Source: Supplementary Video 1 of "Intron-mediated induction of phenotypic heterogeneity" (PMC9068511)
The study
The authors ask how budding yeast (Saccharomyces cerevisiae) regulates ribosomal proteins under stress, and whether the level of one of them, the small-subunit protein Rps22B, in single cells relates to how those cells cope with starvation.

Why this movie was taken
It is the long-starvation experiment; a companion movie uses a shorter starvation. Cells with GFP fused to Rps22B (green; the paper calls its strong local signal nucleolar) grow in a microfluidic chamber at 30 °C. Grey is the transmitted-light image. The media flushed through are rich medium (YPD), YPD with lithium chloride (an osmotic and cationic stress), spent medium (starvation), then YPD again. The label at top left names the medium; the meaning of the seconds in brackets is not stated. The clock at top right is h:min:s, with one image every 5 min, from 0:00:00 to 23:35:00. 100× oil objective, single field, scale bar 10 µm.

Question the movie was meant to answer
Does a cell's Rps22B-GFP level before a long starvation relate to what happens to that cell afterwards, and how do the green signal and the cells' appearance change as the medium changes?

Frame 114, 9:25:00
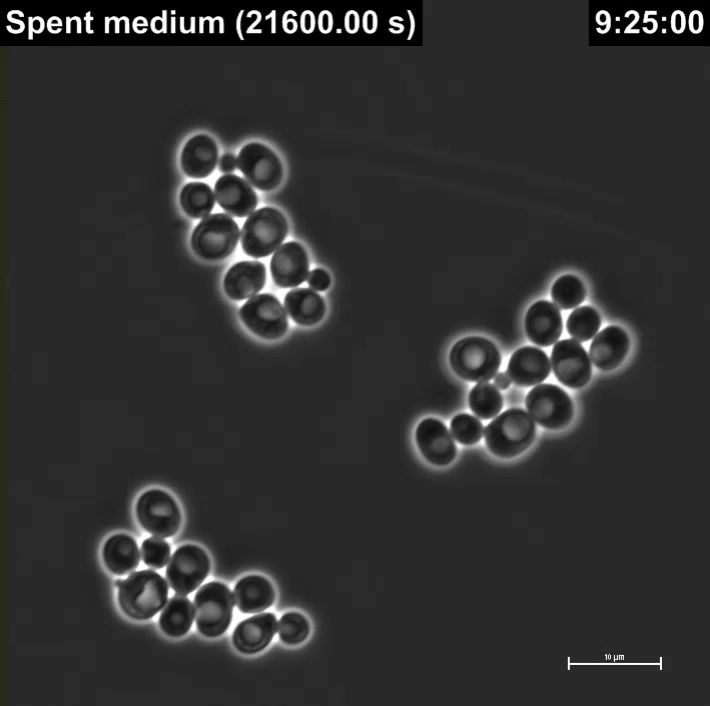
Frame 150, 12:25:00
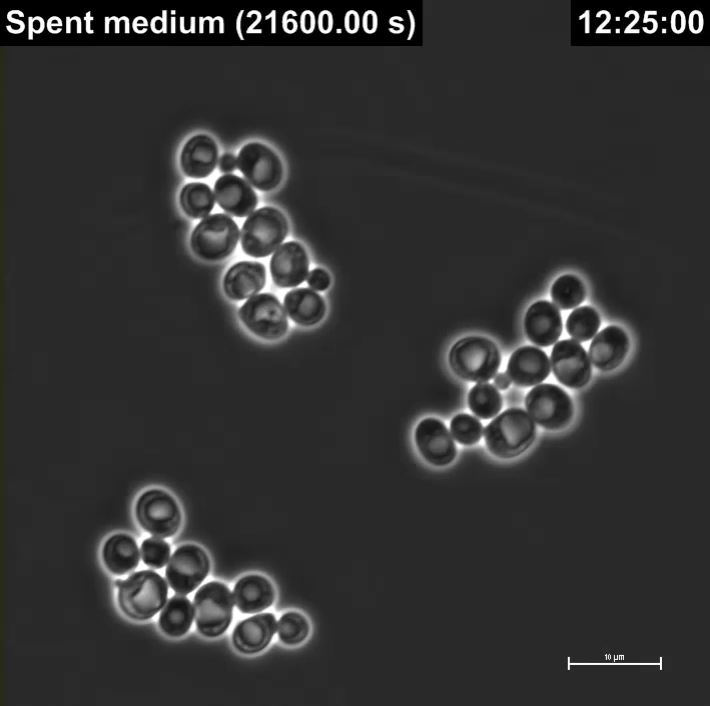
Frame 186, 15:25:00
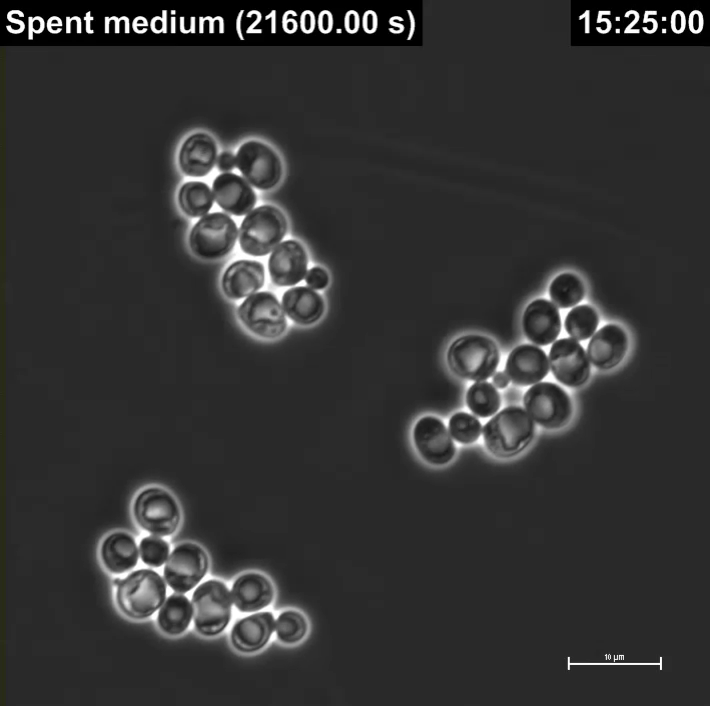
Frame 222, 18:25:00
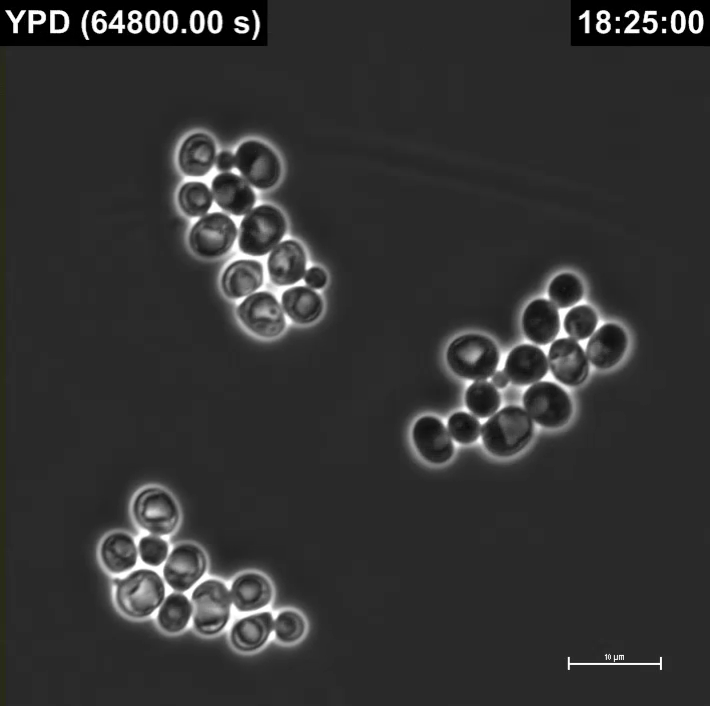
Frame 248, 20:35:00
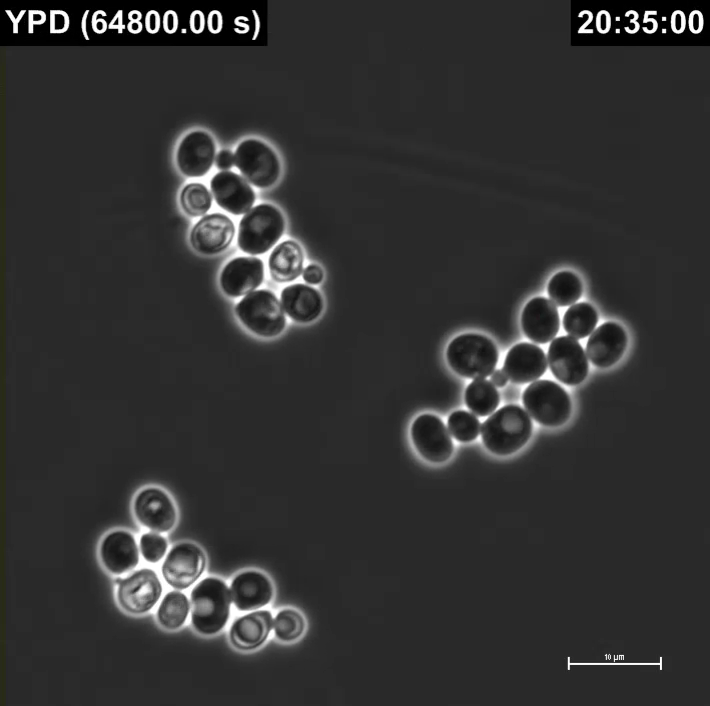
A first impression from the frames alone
Paling during starvation ranks the lineages in the order they later fail. Seen: during starvation the lowest cluster becomes palest and its outline shrinks slightly, the upper is intermediate, and the right stays darkest. After refeeding, failures follow the same order (nine of ten, four of twelve, none of thirteen bodies, from my notes). Inference: loss of cytoplasmic contrast hours before refeeding may be a label-free predictor of fate, and may outperform Rps22B level. Failure following founder lineage suggests a state inherited since before the stresses, though three founders are too few and chamber position could contribute.

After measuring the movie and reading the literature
Paler starving yeast colonies failed more often
In one field of starving yeast, the microcolony that stayed darkest survived refeeding (0 of 12 bodies failed) while the two paler ones lost 4 of 12 and 9 of 10, but at the end of starvation the failing cell was the paler one in only about 19 of 41 comparisons within a microcolony.

The tests this idea most needs, dry-mass imaging, a death dye and many founders at mixed positions, cannot be run on these movies. The test that could be run, whether paler cells within a microcolony are those that fail, came out against it at the end of starvation.

Starved yeast turn from dark to pale in phase contrast. The first reader saw three microcolonies pale in the order they later failed, and proposed paling as a predictor of fate, possibly better than Rps22B.

The colony order is partly real. Just before refeeding mean brightness is 93, 84 and 72 in the lower, upper and right clusters, footprints have shrunk 3.0, 1.5 and 0.3%, and failures are 9/10, 4/12 and 0/12. Background is constant. But at 9:25, the first frame claimed, clusters do not differ (p 0.31), and even at 17:55 lower and upper are alike (p 0.49). What stands is one cluster that stayed darker and survived.

Per cell, paleness at 17:55 gives AUC 0.69 over 34 bodies but 0.46 within clusters, about 19 of 41 pairs. The palest upper cells recovered while darker ones failed. Not all numbers agree: leaving out small bodies gives 0.69-0.72 within clusters at 9:25-12:25, though 0.55 by 17:55. Only 29 pairs, no p value; I treat it as unresolved. Paleness also follows cell size, fitting vacuole growth, which I did not measure.

Nor is paling shown to beat Rps22B. In the upper cluster, late buds aside, the 2 failures are the 2 greenest of 9 and also the two founding bodies. That is post hoc; over the field GFP predicts weakly (0.57) and several bright right cells live.

Other movies are mixed. In Video 2 cells pale and recover. In Video 3 (17 cells) paleness marks failure to re-darken (AUC 0.94) and less surely mCherry loss (0.74, p 0.10; 0.81, p 0.04 at the end of PBS), and cluster means follow losses by tiny margins. In Video 4 (21 cells) nothing is significant.

The paper shows this field with arrows on dying Rps22B-high cells, which by my reading lie only in the two left clusters; I found no discussion of clusters or paleness. Family-correlated fate on nutrient exhaustion (PMC8594939) and low density with poor survival (PMC8629408) are known.

Judgement: a late ordering of three colonies, confounded by ancestry and position, in a paling that many cells reverse.

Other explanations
1. Fate and paling set by a state inherited from the founder: about 12%. For: 9/10, 4/12, 0/12. Against: in the upper cluster, by an eye-read pedigree, the failures are the two founding bodies (U6, U7) and one late bud of each (U4, Uc); 8 other descendants live. Three clusters are too few, and lower and right pedigrees were not scored.
2. Rps22B level sets fate, as the paper says: a contributor, not an account of the ranking. For: in the upper cluster without the late buds U4, Uc, Ub (post hoc), the 2 failures are the 2 greenest of 9 (AUC 1.0; paleness 0.57 at 17:55 but 0.79 at 12:25, cell area 0.79). Against: pooled GFP AUC 0.57, within clusters 0.56 (p 0.76); with strict fates 0.45; cluster GFP medians do not differ significantly; bright right cells R12, R16, R20 live.
3. Chamber position or local medium: about 15%. Cannot be separated from ancestry with three clusters. Within clusters paleness rises toward the bottom of the field (dimmest-25%, rho 0.40, p 0.02; mean 0.31, p 0.08), not along x.
4. Density loss precedes and predicts failure per cell: about 10%. For: Video 3 and the mid-starvation 0.69-0.72. Against: 17:55 values here and Video 4.
5. Focus or display change: about 3%; background constant, halo gradients slightly higher late in all three.

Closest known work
Nearest opened: PMC8594939 (passages). Yeast microcolonies tracked in phase contrast and pH through nutrient exhaustion; a respiration defect is transmitted to progeny (inheritance index 0.52), arises at the shift and not before, and goes with poorer survival. Same: family-correlated fate in starvation. Differs: natural exhaustion, pH and mitochondria, not paleness.
PMC9068511 (source, opened): same field; Rps22B linked to lysis.
PMC8629408 (opened passages): describes low-buoyant-density non-quiescent mother cells and populations that lose colony-forming ability; bulk separation, not tracked cells.
Search results only: PMC12642563 (heritable arresters and recoverers), PMC5473767 (quiescent cells regain viability better).
Left as new: only the late ordering of three microcolonies by phase brightness, and the unconfirmed Video 3 signal.

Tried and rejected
First automatic segmentation of Videos 3 and 4 failed and the second was partial. The dead threshold in a check labelled no cell dead and was replaced after seeing the table. Stricter failure definitions lowered paleness at 17:55 to AUC 0.54 and 0.63 pooled, 0.29 and 0.41 in the upper cluster; the dimmest-25% measure within clusters was 0.50 for all bodies and 0.59 without small ones. Leaving out small bodies did raise the mid-starvation values (0.69-0.72), reported above. Tests the claim needs and could not have here: dry-mass imaging, a death dye, many founders at randomised positions.

